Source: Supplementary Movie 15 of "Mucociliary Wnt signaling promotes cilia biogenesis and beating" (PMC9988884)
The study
The authors use the mucociliary epidermis of Xenopus tropicalis (frog) embryos, whose multiciliated cells carry bundles of motile cilia, to ask whether motile cilia respond to Wnt ligands and what such a response does.

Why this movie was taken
It is one of a set of three high-speed recordings (control buffer, WNT3A, WNT3A + DKK1, a Wnt antagonist). This one is labelled WNT3A: a live stage 28 embryo treated for 2 h with recombinant WNT3A protein (2 µg/ml), held between coverslips. No morpholino injection is described for this set. Single panel, greyscale differential interference contrast, no fluorescent marker; 20x water immersion objective. Imaged regions each showed 2–4 multiciliated cells. Recorded at 993 frames per second; one second (993 frames) is shown, slowed to 60 frames per second. About half the frames appear to be duplicates. Pixel size 0.43 µm, so the field is roughly 150 by 43 µm; no scale bar or clock is visible.

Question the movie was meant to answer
How do the cilia of these cells beat after WNT3A treatment, and at what frequency, compared with the other two conditions?

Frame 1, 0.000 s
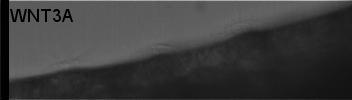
The skin of this tadpole-stage embryo is a mucociliary epithelium, in which scattered multiciliated cells sit among mucus-secreting goblet cells, ionocytes and small secretory cells. Each multiciliated cell normally carries roughly a hundred or more motile cilia. Axonemal dyneins burn ATP to slide the outer microtubule doublets, and the central apparatus and radial spokes help shape that sliding into an effective and a recovery stroke. Aligned basal bodies give the strokes a shared direction, so the cells sweep fluid and mucus over the skin, broadly from head to tail.

The experiment asks whether WNT3A, which signals through Frizzled and LRP5/6, alters this beat. DKK1 blocks LRP5/6, so it tests whether any effect needs that route. Two hours of exposure allows for either changed transcription or direct modification of ciliary proteins.

Here the epidermis is seen in profile against the medium, and three ciliary tufts stand on slight apical bulges about 35–40 µm apart, as expected for spaced multiciliated cells. The cilia are therefore present after treatment. One tuft fans outward, while the middle one arches low along the surface, so the cells are probably at different stroke phases. A single instant cannot show whether they beat, or how fast.

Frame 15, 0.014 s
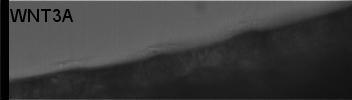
The cilia are beating. In 14 ms the tufts change shape while the epidermal outline and the tissue below stay still, so the movement comes from bending axonemes rather than from a twitch or drift of the embryo. Dynein-driven sliding is therefore active after two hours in WNT3A.

The tuft on the lowest part of the surface loses its outward-reaching cilia within the first few milliseconds, then lies close to the skin. The middle tuft's arch flattens and shifts toward that neighbour. Cilia of the third cell change their outline between successive moments, but they are too faint to trace. An extended tuft that quickly folds down and then stays low would fit the end of an effective stroke passing into recovery, though this assignment is a guess.

No tuft has clearly returned to its starting shape. Frog epidermal cilia often beat at some 20–30 Hz, so 14 ms would be only part of a cycle, and frequency cannot yet be judged.

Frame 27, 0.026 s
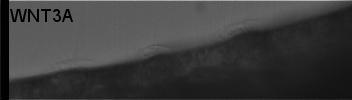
All three multiciliated cells now hold their cilia in low, curved arches over their apical surfaces, which fits axonemes bending through a recovery stroke. In that phase, local dynein activity typically sends a bend from base to tip, keeping the cilium near the skin where it drags little fluid backward. The stroke assignment remains a guess, because single cilia cannot be followed from base to tip.

The third cell, too faint to trace before, shows a curved bundle by about 0.018 s, and strands then stay visible over its downslope flank. The middle tuft stays low until about 0.024 s, then gathers into a compact dome. The lowest tuft goes from lying flat to a smooth arch over its cell. The cells therefore seem offset by several milliseconds, but this is too brief to show a metachronal wave.

The lowest tuft has not clearly regained its opening fan. If so, its period exceeds 26 ms, meaning a beat below about 38 Hz; any WNT3A effect still needs the control for comparison.

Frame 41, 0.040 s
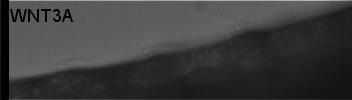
The lowest multiciliated cell is probably moving some of its cilia through another effective stroke. From about 0.026 s short strands reach outward into the medium above the arch, a last one stands near 0.036 s, and by 0.038–0.040 s the tuft is a low, smooth arch again. In tracheal cilia the tip travels higher and faster in the effective stroke than in the slow return (PMC6197291), so outward strands above a low arch fit cilia in the two halves of the beat. They can appear together because the tuft holds many cilia that need not be exactly in phase, which also means that the few milliseconds of visible strands are not the length of a stroke.

The strands recall the opening fan about 28 ms earlier, but only loosely. Each cilium passes over its cell twice per cycle, once in each direction, so a similar outline can mark half a cycle, and no period can be set from it.

The neighbours are out of step. The middle tuft opens from its dome into low strands that trail upslope past its cell, while the third cell's curved bundle shortens into a compact cluster over its downslope flank. A WNT3A effect cannot be judged without the control.

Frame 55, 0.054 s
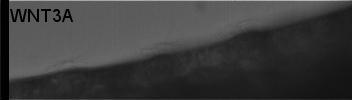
The third, uppermost multiciliated cell has probably begun its own effective stroke. Its cilia bunch on the downslope flank until about 0.042 s, some then stand outward, strands lie past the apex by about 0.048 s, and the tuft arches over the apex at 0.052–0.054 s. Dyneins thus seem to carry some cilia upslope, although the tuft mixes several phases and single cilia cannot be followed through a whole sweep. If planar polarity has aligned the basal bodies, upslope would be the flow direction, but no moving fluid is visible to confirm it.

The middle tuft stays low, its strands joining into an arch over the cell by 0.052 s and flattening by 0.054 s. The lowest tuft keeps its shallow arch until about 0.047 s, then rises into a rounder one. These arches recall the outlines near 0.024–0.026 s, but the arrangement of strands does not match, so they are probably opposite halves of one cycle.

The lowest and uppermost tufts now come closer to their opening arrangement instead. If 54 ms is the full cycle, the cilia beat at about 18 Hz. That rests on a single weak return, without the control.

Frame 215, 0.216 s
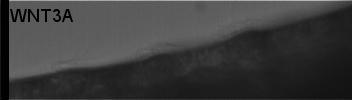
The three multiciliated cells have now repeated their beat several times with no visible loss of tuft size or movement and no shift of the epidermal outline. Their axonemal dyneins are therefore sustaining repeated bending. In all three tufts the arrangement of cilia returns about every 54–58 ms, and weakly again after two cycles, which sets the beat at about 17–18 Hz.

The stroke has two directions at two heights. Within about 4 µm of the skin the cilia slide downslope at roughly 0.3 mm/s, whereas fainter tips more than 5–8 µm out sweep upslope at about 1 mm/s. A slow return close to the surface and a fast sweep far from it are the marks of recovery and effective strokes, so the cells are pushing upslope. Other work puts power-stroke tip speed in frog epidermis near 1 mm/s (PMC7616087).

The uppermost cell gives the clearest single sequence. Its cilia reach past the apex in a long, low arch by 0.189 s, draw back over the apex at 0.196 s and cluster on the flank by 0.209 s, as expected for a return after an upslope stroke. The lowest cell has flattened strands at 0.196 s while the middle one holds a low arch, so the neighbours look out of step. No WNT3A effect can yet be inferred.

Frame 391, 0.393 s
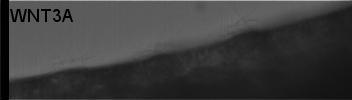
The three multiciliated cells are in the same working state as about 180 ms earlier: each still carries its tuft and keeps reshaping it at about 18 Hz, while the epidermal outline holds still. The axonemes are therefore still supplied with enough ATP for continuous dynein-driven bending, with no sign of pausing or fatigue. The cilia near the skin keep sliding downslope at about 0.3 mm/s, so the return stroke has kept its direction.

In the uppermost cell, cilia lie along the downslope flank at 0.346 s, form a tight hook near the apex at 0.359 s, arch there at 0.373 s and reach upslope past it at 0.379–0.386 s. By 0.393 s some stand outward above the flank. This last change comes too soon to be the next beat of the same cilia, so the tuft's cilia are probably slightly out of phase and its outline mixes several strokes.

That would also explain why each tuft matches itself only partly from one cycle to the next, although the return at 54–56 ms appears in all three. No WNT3A effect can be inferred without the control.

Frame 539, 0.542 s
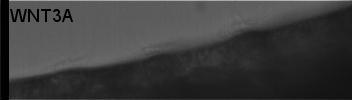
The three multiciliated cells keep beating in the same state as 150 ms earlier, with tufts of similar extent and an epidermal outline that holds still. Any WNT3A effect was presumably set up during the two-hour exposure, so this half second samples an established beat rather than a response unfolding.

The lowest cell is now the clearest by eye. Its cilia bunch into a short dome at 0.508 s, spread into a long, smooth arch at 0.515 s, still lie extended at 0.528 s, bunch again at 0.535 s and slant outward by 0.542 s. The smooth arch suggests that many cilia bend nearly together, probably helped by aligned basal bodies and fluid coupling, whereas the uppermost tuft shows scattered strands, as expected if its cilia are less in phase.

The two domes, about 27 ms apart, differ in the arrangement of their strands and are probably the two halves of one cycle; the tuft best matches itself a full 54 ms earlier. The middle cell repeats most faithfully in this interval, about every 56 ms, so its cilia are probably best in phase now. All three cells therefore beat near 18 Hz. Whether WNT3A changed the beat still requires the control.

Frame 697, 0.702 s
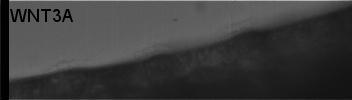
The cilia are driving fluid over the skin, and two objects show it. A large, rounded, out-of-focus body, roughly 25 µm across, is carried upslope past all three multiciliated cells between about 0.59 and 0.70 s at about 1.0 mm/s. Behind it a small particle, 12–15 µm above the epidermis, appears near 0.683 s and also travels upslope. This supplies the fluid evidence missing earlier and agrees with the fast upslope sweep of the cilia tips, so the basal bodies are probably aligned that way. Two objects moving the same way make a swimming microbe unlikely.

The small particle speeds up from about 0.6 to 1.8 mm/s as it passes over the middle tuft (0.693–0.699 s), then slows to about 1.1 mm/s by 0.702 s. It may be feeling the local push of that tuft, since each frog ciliary bundle acts as a local force on the fluid (PMC7616087); a well-timed stroke is the other possibility.

The middle tuft reaches upslope in a long arch at 0.654 s, bunches on its downslope flank by 0.667 s and extends again by 0.674–0.681 s. It still returns about every 56 ms, but less exactly than before, although its cilia move as much. They have probably drifted out of phase, though the passing body disturbs the view. Whether WNT3A altered beat or flow still needs the control.

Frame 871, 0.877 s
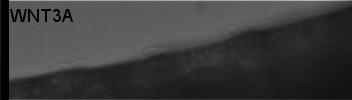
The three multiciliated cells remain in the steady beating state seen 175 ms earlier. Their tufts are of similar extent and the epidermis stays still, so nearly a second of dynein work passes without visible fatigue. The small particle continues upslope: it slows to about 0.65 mm/s between the middle and uppermost cells (0.709–0.713 s), quickens to about 1.1 mm/s as it nears the uppermost tuft, and leaves through the edge of the field by about 0.723 s. Slow flow between tufts and faster flow over them would fit fluid pushed locally by each cell, though one particle cannot separate place from time.

The middle cell gathers its cilia low over the downslope flank at 0.830 s, extends them upslope as long, nearly parallel strands by 0.850 s, and shows them shortened again over the flank at 0.857 s. They extend again by 0.863–0.870 s and draw together over the apex by 0.877 s. The parallel strands could mark the end of an effective stroke, reached by many cilia together.

These changes come faster than one beat, and the strands do not match in detail, so they probably reflect groups of cilia at different phases. Each tuft still returns every 52–56 ms, close to 18 Hz, with the middle cell less exact than before 0.54 s. A WNT3A effect still needs the control.

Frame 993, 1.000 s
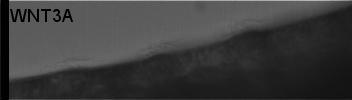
The multiciliated cells end the recording still beating, with tufts as extensive as 120 ms earlier, so dynein activity is sustained throughout this second after WNT3A exposure.

The lowest cell holds long, smooth strands at 0.960 s, has cilia spread low over its downslope flank at 0.980–0.986 s and arches over its apex again by 1.000 s. The uppermost cell arches over its apex at 0.946 s, keeps its cilia mainly on the downslope flank through 0.980 s, then extends upslope to a similar arch at 1.000 s. That 54 ms return is a true match in the arrangement of strands and fits one whole beat: a curled return along the skin followed by an effective stroke in the direction the particles moved. The lowest cell's second arch differs from its first, so it is probably another phase rather than a completed cycle.

Over the whole second all three cells beat at nearly the same rate, about 18 Hz (17.7–18.3 Hz), without speeding up or slowing down. A weaker rhythm at twice that rate, strongest in the uppermost cell, is expected because cilia cross the same place once in each stroke. The comparison with control and WNT3A + DKK1 is needed to judge any Wnt effect.

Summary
The multiciliated cells of this embryo's skin turn ATP into fluid flow: dyneins slide axonemal doublets, bending the cilia through an effective stroke and a curled return. After two hours in WNT3A, three such cells beat steadily from 0 to 1.000 s with tufts of similar extent, while the epidermis stayed still. Cilia within about 4 µm of the skin slide downslope at roughly 0.3 mm/s, whereas fainter tips farther out sweep upslope at about 1 mm/s, so the return runs downslope and the effective stroke upslope. The fluid moves the same way. A large out-of-focus body (0.59–0.70 s) is carried upslope past all three cells at about 1.0 mm/s, and a small particle (0.683–0.723 s) follows at 0.6–1.8 mm/s, fastest over the middle tuft.

All three tufts repeat every 54–57 ms, or about 18 Hz. Similar outlines also appear about half a cycle apart, because cilia pass over the cell once in each stroke.

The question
This movie answers its own part. After WNT3A the cilia beat continuously with two-phase strokes that drive fluid upslope, at 17.7–18.3 Hz in the three cells and with no trend over the second. The same measure gives 17.9–18.6 Hz in the control recording and about 14–17 Hz in the WNT3A + DKK1 recording, where the rhythm is less regular. In these three examples WNT3A is therefore no faster than control, while the embryo that also received DKK1 is slower. With one embryo per condition, differences between embryos, temperature and position could produce or hide such a gap, so neither a WNT3A effect nor its absence can be concluded. Many embryos per condition are needed.

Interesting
1. The middle cell repeats its shape most exactly at about 0.39–0.54 s, then about half as well until 0.88 s, although its cilia keep moving as much. Its cilia probably drift in and out of phase rather than slowing or leaving focus. Confidence is moderate, because a large body passes overhead during part of this time. Longer recordings with phase measured at several points per tuft would test it.

2. Neighbouring cells about 36 µm apart beat within about 1 Hz of each other but look out of step, and the phase gap between the lowest and middle cells seems to drift. Fluid coupling may be too weak over this gap to lock them. Confidence is moderate for similar rates and low for the drift. Cross-correlating tufts at different spacings, or in more viscous medium, would test it.

3. The movie legends report that WNT3A-treated embryos glide faster, yet this example beats no faster than the control example. Either the pair is unrepresentative, or thrust could rise through stroke shape or coordination. Confidence is low. Measuring frequency, tip sweep and flow over the same cells before and after WNT3A would separate these.

